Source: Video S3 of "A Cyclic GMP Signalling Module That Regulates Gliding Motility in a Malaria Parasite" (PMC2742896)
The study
The authors use gene deletions and an inhibitor to ask whether signalling through cGMP plays a part in the shape and gliding of ookinetes, the motile stage of the rodent malaria parasite Plasmodium berghei that forms in the mosquito blood meal. PDEδ is a phosphodiesterase, an enzyme that breaks down cyclic nucleotides.

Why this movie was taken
It is one of a set recording mutants lacking pdeδ; this one was chosen to show a mutant ookinete with the normal banana-like shape. Ookinetes were cultured in vitro from infected mouse blood, so blood cells may also be present, and embedded in diluted Matrigel, a gel of extracellular matrix. Single panel, differential interference contrast, 63× objective, no fluorescent marker. Methods give one frame every 5 s for 10 min, though the file holds more frames than that implies; the printed clock runs from 00:00:00 to 00:09:54 (read as h:min:s). Scale bar 10 µm.

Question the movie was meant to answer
Does a normally shaped ookinete lacking PDEδ move in the gel, and if so how, along what path and how fast?

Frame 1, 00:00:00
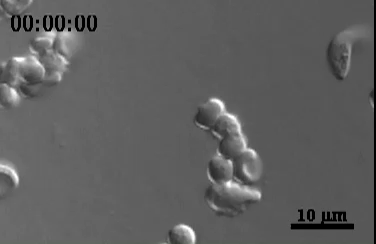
The ookinete is the crescent-shaped cell that must glide out of the mosquito's blood meal and cross the midgut wall. It has no cilia or flagella. In the standard model, micronemes at its apical end secrete adhesins such as CTRP, and an actin-myosin motor anchored to the inner membrane complex beneath the plasma membrane drives them rearward, pushing the cell forward against the matrix. The pellicle and its microtubules hold the curved shape. A guanylyl cyclase makes cGMP, which activates the kinase PKG, and PDEδ normally breaks cGMP down. Without PDEδ, cGMP should be too high or poorly timed, though nothing here reports its level. Choosing a normally shaped mutant helps separate a fault in gliding control from one caused by misshapen architecture.

The likely ookinete lies alone near the right edge, with a granular, tapered end in focus and the rest of its body bending away into blur. It therefore seems to lie obliquely through the gel, so movement in depth could go unmeasured. Its polarity is not yet clear. The rounded, clumped cells are probably red cells and other blood cells, useful as fixed landmarks; the elongated body ending the central chain is ambiguous. One frame cannot show whether the parasite is gliding.

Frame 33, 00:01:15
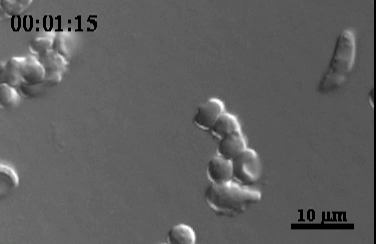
The mutant ookinete is gliding: its tapered end leads, and the rest of the body follows through the bend and into focus, so this front is presumably apical. The blood cells stay fixed, which rules out drift. The front advances about 4 µm in projection (roughly 3 µm/min), but only just over 1 µm of that comes in the first 50 s, and the rear also creeps at about 2 µm/min. The tip stays in focus during this slow start, so a weak early pull on the gel is at least as likely as travel in depth. The motor therefore works without PDEδ, at least in this cell.

The front then turns aside and blurs while the formerly blurred rear sharpens. It turns to the side opposite the rear's first bend, so the cell takes on a shallow S. It is thus threading a track that bends one way and then the other through several depths, as the helical gliding of normal ookinetes would produce [PMC4286792], though no full turn is visible yet.

A notch appears behind the tip and stays nearly in place in the gel as the front lengthens beyond it. The parasite is possibly squeezing through a tight spot in the matrix, although a twist or the focus change could also produce this outline.

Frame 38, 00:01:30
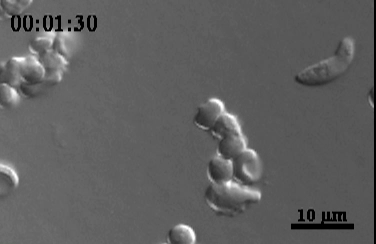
The mutant ookinete is still gliding while its front half swings sharply around a bend. The leading tip moves about 4 µm in projection, half of it in the last 5 s, but the rear advances only about 1.4 µm (roughly 5 to 6 µm/min). The tip's motion therefore mixes forward travel with turning and tilting and overstates gliding speed. The rear's rate falls within the 5 to 10 µm/min reported for normal ookinetes [PMC4286792], though one short interval cannot establish a sustained speed.

The front sharpens to show a dense, pointed tip, probably the apical complex, and granular cytoplasm, so this half is tilting into the focal plane. Rearward pull on adhesins along a curved, chiral pellicle could turn the cell as it advances, but no complete rotation is visible.

The notch now moves rearward by about 2 µm and opens into the inner angle of the bend. This corrects the earlier view of it as nearly fixed in the gel: a travelling twist or fold now fits better than a stationary tight spot.

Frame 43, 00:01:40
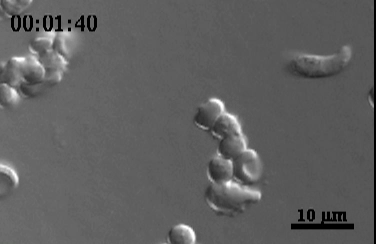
The mutant ookinete keeps gliding and steers its apical end out of the focal plane, so its path is truly three-dimensional. The tip swings toward the cell's concave side over the first 5 s, then blurs into a faint extension as it moves in depth. Its projected displacement of 2 to 2.5 µm therefore underestimates its real path. The rear follows by about 1.3 µm (roughly 8 µm/min in projection), mostly in the last 5 s, so the motor is driving the whole cell forward.

The dark granules, probably hemozoin pigment, shift from mid-body toward the concave edge. This suggests the cell is rolling about its long axis, as in corkscrew gliding, though tilt or internal movement could look similar and no full turn is visible.

The sharp notch relaxes into a smooth bend that stays within about 0.5 µm of its place in the gel while the rear closes on it. This weakens my preference for a travelling twist: the body could instead be threading a fixed bend in its track.

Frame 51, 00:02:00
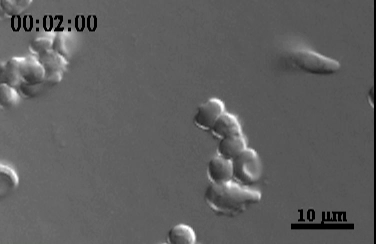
The mutant ookinete keeps gliding front-first, driving its apical half deeper out of the focal plane while its rear follows. The front dissolves into a broad haze that extends farther ahead and to the side, and the granules that were sharp there fade from view. Whether it is climbing or diving cannot be told.

The rear end covers about 3.3 µm in 20 s (roughly 10 µm/min in projection). It first sweeps sideways out of its upturned position, then moves forward. It ends where mid-body had just been, which supports the idea that the body is threading a curved track in the gel, with motor force still reaching the matrix along its length.

The visible crescent also shortens and straightens. Foreshortening explains much of this; rolling that turns the concave side toward or away from the viewer could add to it. Corkscrew gliding therefore remains plausible, but no full turn is shown. Losing PDEδ has not visibly stalled this cell over this interval.

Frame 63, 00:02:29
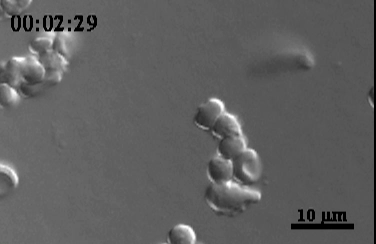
The mutant ookinete glides steadily out of the focal plane, and its rear now follows the apical half into a different depth. The rear advances in each 5-s step, covering about 4 µm in 29 s (roughly 8 to 9 µm/min in projection, a minimum because of the tilt). The blurred front advances by a similar amount, so the cell is truly translocating. Such even progress suggests that adhesin engagement and motor pull are continuous rather than stop-and-go, without PDEδ.

The body also bends the other way. It was concave on the side away from the blood-cell chain until about 00:01:50, was nearly straight at 00:02:00, and by 00:02:29 arches with its concave side toward the chain. A rigid, curved cell that rolls about half a turn would show this, so with the depth change it supports corkscrew gliding; a change of tilt, or a body following a bent track, could look similar.

The rear again ends where the body had been, strengthening the idea that the cell threads its own curved track. A faint speck remains where the rear lay at 00:02:00. Gliding apicomplexan parasites are known to shed surface material, but this could equally be debris uncovered by the passing cell.

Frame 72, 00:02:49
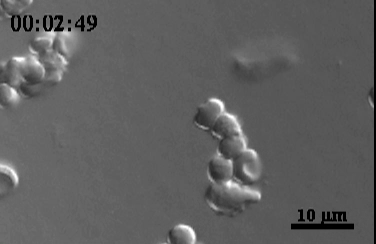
The mutant ookinete keeps gliding while its leading half turns back toward the focal plane and its rear sinks into blur. From about 00:02:39 the front regains a defined edge, so the earlier departure from focus was one arm of a path that bends in depth, not a one-way climb or dive. Part of the front may still lie out of focus, so this edge need not be the apical tip.

Front and rear both advance nearly 3 µm in 20 s (roughly 8 µm/min in projection), in similar 5-s steps. The motor therefore keeps its pace through the turn, with no sign of stalling without PDEδ.

The body's bend reverses again. At 00:02:29 its concave side faced the blood-cell chain; by 00:02:49 both ends turn away from the chain and the middle bulges toward it. A second reversal within a minute, together with the return in depth, strengthens the case for a rolling, corkscrew path. A change of tilt could do the same, and no full turn has been followed.

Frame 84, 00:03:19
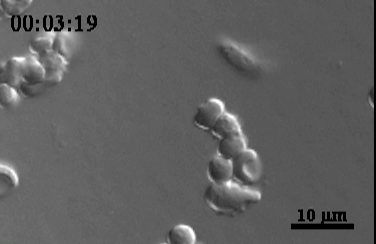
The mutant ookinete steers its apical end back to and through the focal plane, so its path now includes both an exit from this depth and a return. The front sharpens from about 00:02:54, with no haze ahead of it, suggesting that the earlier leading edge was the real tip. By 00:03:14 the tip is softening again while mid-body is crisp. The sharpest zone stays nearly fixed in the gel as the cell slides through it, so the body is threading the plane obliquely.

The tip advances about 4 µm in 30 s (roughly 8 µm/min in projection) in fairly even steps, while swinging toward the cell's concave side, away from the blood-cell chain. The rear follows toward where mid-body lay. Motor output therefore stays steady without PDEδ.

The bend, deepest near 00:03:00, flattens as the cell passes on. Out-and-back travel combined with turning strengthens the case for a helical path. Dark granules, probably pigment, appear and fade along the body, but focus alone could explain this, so rolling remains unproven.

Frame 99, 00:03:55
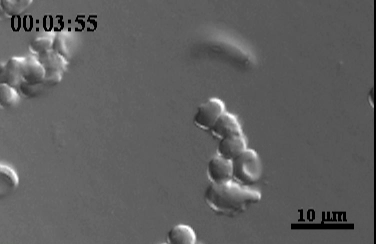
The mutant ookinete glides on through another depth change, carrying its apical end back out of the focal plane while its rear rises or sinks into it. Contrast softens along the body by 00:03:35. Granules near the rear then sharpen by 00:03:50 as the leading third fades.

The blurred tip advances about 4.5 to 5 µm in 36 s (roughly 8 µm/min in projection), against only 2 to 3 µm for the rear. Changing tilt probably explains much of this mismatch, so it need not mean that the cell stretches. No pause is evident, so the motor is still working steadily without PDEδ.

The nearly straight outline becomes a crescent that bends toward the blood-cell chain, opposite to the bend at 00:03:00. This third reversal since 00:01:50 is what a rigid, curved cell rolling as it advances would show. One granule also appears to shift from the concave edge toward the midline, which hints at rolling. With the repeated focus changes, this favours corkscrew gliding, but a complete rotation remains unproven.

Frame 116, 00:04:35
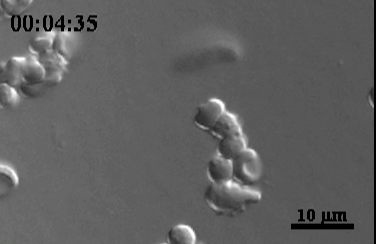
The mutant ookinete glides on around the arc set by its curved body, carrying its whole length out of the focal plane. Mid-body granules are lost first, and the rear granule last, by about 00:04:30. This order fits the rear following the apical half along one oblique track.

The tip advances about 4 µm in 40 s and the rear nearly 3 µm (roughly 4 to 6 µm/min in projection), slower than before. The rear barely advances until about 00:04:10, then speeds up after 00:04:15. My earlier picture of even pacing therefore needs loosening: the motor may have slackened briefly, but steeper travel in depth would look the same.

The cell axis swings by roughly 25° toward its concave side, as expected if the pellicle's curvature steers the path. That concave side faces the blood-cell chain throughout, so no half-turn about the long axis is evident here. Taken alone, this interval would fit flat circling; the bend reversals before 00:03:55 make a slow helix the better reading, though corkscrew rotation remains unproven.

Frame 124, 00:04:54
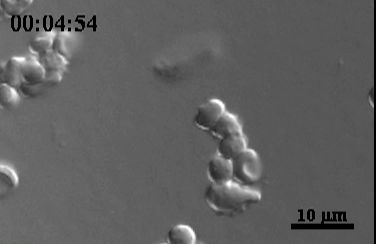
The mutant ookinete brings its apical end back toward the focal plane while its rear sinks farther out, its second such return. Granules near the front become distinct by 00:04:49 and the rear fades. The blood cells stay about equally sharp, so the parasite, rather than the focus, is changing depth. Repeated excursions fit a helical track better than one chance bend, though focus gives neither handedness nor a count of turns.

Both ends advance about 3 µm in 19 s (roughly 9 to 10 µm/min in projection), and faster after 00:04:44. Motor output may be rising, but a path levelling out would also show more of the same speed, so the slackening I suggested earlier need not have been a motor fault.

The tip now stops bending toward the blood-cell chain and begins to turn away from it, while the blurred rear still arches the old way, so the body passes through a shallow S. The new bend thus starts at the apical end and the rear has yet to enter it, as expected for a cell threading a track that curves alternately to either side. This argues against flat circling and repeats the change seen before 00:02:49.

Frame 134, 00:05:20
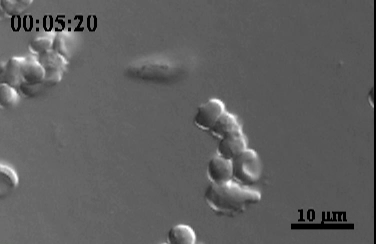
The mutant ookinete keeps gliding while its front half levels out near the focal plane and its rear remains at another depth. Tip and blurred rear both advance about 4.5 µm in 26 s (roughly 10 µm/min in projection), in fairly even steps, so the motor keeps pulling steadily without PDEδ.

Granules, probably pigment, sharpen along the front half. The sharp zone advances less than the tip, which softens by 00:05:20, so the cell is again threading obliquely through this depth.

The bend reversal that began at the front before 00:04:54 now takes in the whole cell: around 00:05:00 its bulging edge faces the blood-cell chain, whereas at 00:04:35 the concave side did. By 00:05:20 the outline has flattened again. The granules lie nearer the edge away from the chain. These changes fit roughly half a roll about the long axis and continue the alternation seen since 00:01:50, which supports corkscrew gliding. Tilt, the blurred rear and one-sided shading could still exaggerate the reversal.

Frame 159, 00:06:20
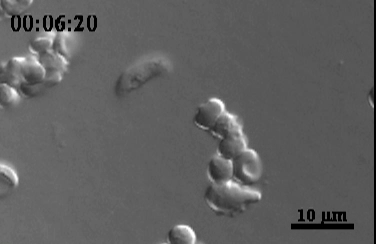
The mutant ookinete rolls as it glides, turning its concave side back toward the blood-cell chain. From about 00:05:30 to 00:06:10, granules that lay along the edge away from the chain give way to a row along the chain-facing edge, while the bulge reverses to the far side. With the opposite reversal before 00:05:20, this fits roughly one full roll since 00:04:35 and is the best evidence so far for corkscrew gliding. Because no single granule is tracked throughout, focus changes could mimic the shift, and a roll back the other way would look similar.

The apical end steers around a bend, swinging the body axis by 20 to 30°. The tip covers nearly 3 µm in the first 30 s, but only about 1.5 µm in the next 30 s; the rear moves at roughly 4 µm/min. Most of the body is in focus around 00:06:00, so travel in depth explains this slowing less easily than before. Adhesion or motor output may have slackened, though the tip blurs again by 00:06:20. The pace is therefore variable, but there is no stall.

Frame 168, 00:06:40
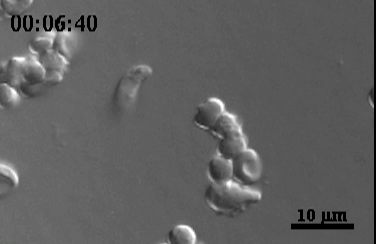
The mutant ookinete speeds up again as it glides round a tight bend, so the slackening before 00:06:20 was brief. Rear and blurred front each cover just over 3 µm in 20 s (roughly 10 µm/min in projection). Most of the rear's advance comes after 00:06:25, so the motor still delivers its earlier pace without PDEδ.

The apical end turns toward the concave side and leaves the focal plane while the rear sharpens into a small hook. The body axis swings by roughly 30°, and the rear closes on a bend that stays nearly fixed in the gel, as expected for a curved cell threading its own track.

One granule cluster, probably pigment, can be followed until about 00:06:35. It travels forward with the body and shifts from near the concave edge toward the midline, which suggests a partial roll, though tilt could do this too. The concave side still faces the blood-cell chain, so no half-turn occurs here.

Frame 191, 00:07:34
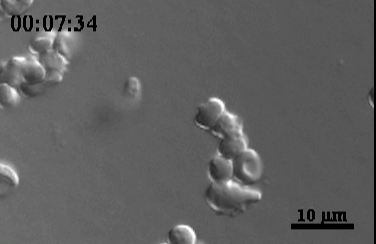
The mutant ookinete sends its apical half farther out of the focal plane, and its rear probably rolls as it follows. The rear hook swings about 1.5 µm by 00:06:50 and straightens by 00:07:00, as if pulled through the bend. Projected movement then almost ceases: neither visible end shifts more than about 0.2 µm between 00:07:00 and 00:07:10, and the rear covers only about 1.5 µm in the whole 34 s (roughly 3 µm/min). Meanwhile the front becomes a detached haze and the sharp part of the body shortens to about 3 µm. Steep tilt can hide much of the speed. The motor may also have slackened, because the visible end stays near focus throughout, unless this is an optical section with the body sliding through it.

The granules shift from the edge away from the blood-cell chain toward the midline and slightly beyond by 00:07:14. The body's bend also reverses from about 00:07:05, so its concave side now faces away from the chain. Together these suggest another roll of up to half a turn, favouring corkscrew gliding without PDEδ, although tilt and one-sided shading of the haze could exaggerate it.

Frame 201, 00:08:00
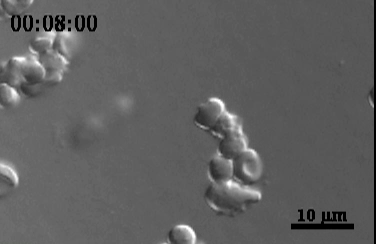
The mutant ookinete pulls its rear out of the focal plane after its apical half, so the whole cell now lies at another depth while the blood cells stay sharp. The rear granules fade by 00:07:39–00:07:44 with barely 0.2 µm of projected movement in the first 5 s. The rear then covers about 2.5 µm by 00:08:00, with its largest step, just over 1 µm, at the end. Sideways motion was therefore small while the rear was changing depth, making steep travel the better explanation for the slow rate before 00:07:34, although a brief fall in motor output remains possible.

The rear also turns in behind the front. The distance between the rear and the middle of the front haze grows from roughly 6 to 9 µm, but the outer limits of the blur hardly spread, so the front half is probably levelling out along its track and coming into view rather than stretching. The front seems to advance faster, but its haze divides and changes shading, so that speed is unreliable. Continued gliding without PDEδ is clear, but blur hides the curvature and granules, so this interval neither confirms nor weakens rolling.

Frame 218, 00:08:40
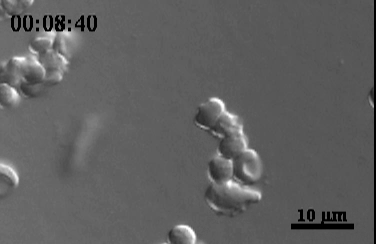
The mutant ookinete rounds a bend, slows, then glides on, all at another depth while the blood cells stay sharp. Both blurred ends cover about 3 µm by 00:08:15, then only about 0.5 µm each between 00:08:20 and 00:08:30 (roughly 3 to 4 µm/min in projection), before picking up to roughly 7 µm/min by 00:08:40. The blur hardly changes during this lull, so steep travel in depth explains it less easily than before. Adhesins may briefly have failed to engage or release, or motor output may have dipped, but the cell does not stop and recovers within seconds without PDEδ.

The body, previously broken into patches, becomes one continuous crescent and then straightens as its axis swings by about 25°, with the rear drawing into line behind the front. This again fits a cell threading its own curved track. The crescent's concave side faces the blood-cell chain, opposite to its direction around 00:07:40. A further half-roll would explain that and would continue the earlier alternation, though the turn itself was lost in blur.

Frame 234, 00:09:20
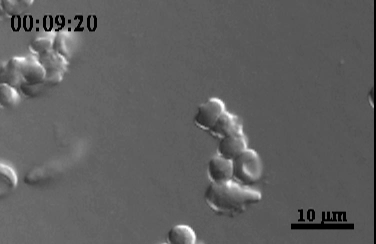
The mutant ookinete steers its apical end through a sharp turn and back into the focal plane, its third such return, while its rear stays at another depth. The front is blurred until about 00:09:10. By 00:09:20 the tip has a crisp edge and granular cytoplasm, about 1 µm from a red cell that has hardly moved.

The front advances about 6 µm in 40 s (roughly 9 µm/min in projection). The rear covers about 1.5 to 2 µm by 00:09:00, then roughly 3.5 µm. Tilt or the front's sideways swing could explain this mismatch, so it need not mean uneven motor output. The brief slowing before 00:08:30 had no lasting effect, and gliding continues without PDEδ.

The body changes from nearly straight to a crescent whose concave side now faces away from the blood-cell chain, opposite to its bend at 00:08:30. This is the latest in a fairly regular series: bends to this side have peaked near 00:01:30, 00:03:00, 00:05:00, 00:07:40 and now 00:09:10, with opposite bends between them. Such alternation every two minutes or so, with the repeated depth changes, is what a curved cell on a helical track would show and favours corkscrew gliding over chance turns. However, a body bending along its curved track could look similar.

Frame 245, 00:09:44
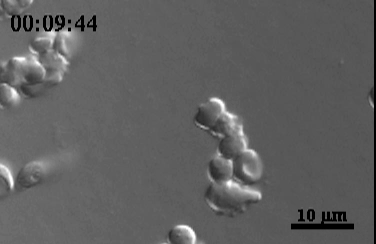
The mutant ookinete now dives or climbs steeply through the focal plane beside the red cell, still gliding as the recording nears its end. The narrow in-focus tip gives way by 00:09:40 to a broad, granular oval, while the trailing half stays hazy. Probably the apical tip has passed through this depth and thicker mid-body is following, so the visible front edge is no longer the tip. That edge advances only about 1.2 µm in 24 s (roughly 3 µm/min in projection), while the rear closes in by 2.5 to 3 µm (roughly 7 µm/min). Steepening tilt explains the slower front and shorter span, although resistance ahead could add to it.

The red cell's near rim, which had stayed within about 0.1 µm of its place throughout the approach, shifts away by about 0.6 µm while other blood cells stay put. The shift begins when the parasite is about 1 µm away and grows as it closes in. The parasite is probably pushing it, directly or through the gel, a sign that the motor delivers useful force without PDEδ.

Granules, probably pigment, form a ring-like cluster, but focus changes explain this as well as rolling does, so corkscrew gliding remains favoured rather than proven.

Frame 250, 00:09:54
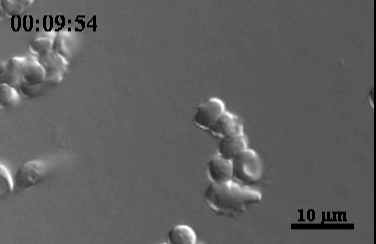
The mutant ookinete ends the recording still tilted through the focal plane and barely advancing in projection. Over 10 s the visible front edge moves about 0.3 µm and the trailing haze perhaps 0.3 to 0.5 µm, with no abrupt step. Granules, probably pigment, creep forward with mid-body and their ring loosens, but the shift is too small to show rolling. The red cell's near edge recedes by at most another 0.1 to 0.2 µm, which adds little to the case for pushing. Steep travel in depth could still hide speed. However, the focused oval hardly changes, so the motor may also be slackening or the red cell or gel resisting it. The movie stops too soon to tell.

Overall, this normally shaped cell glides without PDEδ, with slow spells, at roughly 6 µm/min averaged along its projected path, a minimum. Its bend has alternated sides about nine times, one full cycle every two minutes or so, while its depth repeatedly changed. That regularity favours a corkscrew path like that of normal ookinetes. One selected cell cannot show that its speed is normal.

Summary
This ookinete lacks PDEδ, so its cGMP should be too high or poorly timed, although nothing here measures it. In the standard model, apically secreted adhesins grip the gel and an actin-myosin motor beneath the plasma membrane drives them rearward, pushing the rigid, curved cell forward.

The cell glides apical end first throughout the recording while most blood cells stay fixed. It creeps until about 00:00:50, then speeds up and turns sharply near 00:01:30. By 00:02:29 it has left the focal plane, and its front returns by 00:02:54. It exits again by 00:04:35 and its front returns near 00:04:54. Its bend reverses about nine times, peaking to one side near 00:01:30, 00:03:00, 00:05:00, 00:07:40 and 00:09:10 and to the other side in between. Around 00:06:00 its granules also cross from one edge to the other, suggesting rolling. It bends tightly at 00:06:40, hardly moves in projection from 00:07:00 to 00:07:10, leaves focus after 00:07:34, and slows briefly around 00:08:20–00:08:30. Its tip refocuses by 00:09:20 beside a red cell, and projected advance slows until 00:09:54. The rear repeatedly enters places the body had occupied, so the cell probably threads its own curved track.

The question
This normally shaped PDEδ mutant does move. Its front ends about 54 µm from its start, and the body covers about 59 µm along the projected path, or roughly 6 µm/min. This is a minimum, since travel in depth is missed. Short stretches reach about 10 µm/min.

The path is persistent overall but curves alternately to either side and in depth, most likely a corkscrew with a turn about every 1.9 min (single cycles 1.5 to 2.8 min) and an advance of about 11 µm per turn. Normal ookinetes tracked in three dimensions took 1.6 ± 0.4 min and 12.6 ± 4.2 µm per turn, at 10.5 ± 2.3 µm/min [PMC4286792]. In the study's own recordings, the wild-type cell travels at a similar projected rate (about 41 µm net in 6 min 40 s) with similar bend reversals, whereas the cell lacking GCβ, which makes cGMP, shifts its front only about 3 µm in 10 min. Later work found faster average gliding after pdeδ deletion [PMC3942320]. One selected cell cannot show that speed is normal or represents the mutant, and no complete rotation was followed directly.

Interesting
1. The cell's bend alternates sides about every minute while its front leaves and re-enters focus. A chiral pellicle or motor path could produce this helical travel, which loss of PDEδ would then leave largely intact. I am fairly confident of the alternation and moderately confident of rolling, which tilt and shading could mimic. Fast three-dimensional imaging with a fixed off-axis surface mark would give handedness and pitch, compared with normal ookinetes.

2. The mutant's pace varies. It advances only about 1 to 2 µm/min until 00:00:50, nearly stops in projection at 00:07:00–00:07:10, and its tip slows to about 3 µm/min before 00:06:20 with most of the body in focus around 00:06:00. Adhesin engagement or motor output may fluctuate, possibly through cGMP or calcium. Depth travel explains the first and last less easily than the 00:07:00 pause. Three-dimensional tracking with a calcium or cGMP reporter, in mutant and control cells, could test this.

3. The red cell's near rim holds its place for nine minutes, then recedes by about 0.6 µm as the parasite arrives (00:09:20–00:09:44), suggesting that the parasite pushes the cell or the gel. The shift is clear; that it reports force is moderately likely, as the red cell could tilt or deform. Beads in the gel and traction measurements would test whether the parasite transmits force.

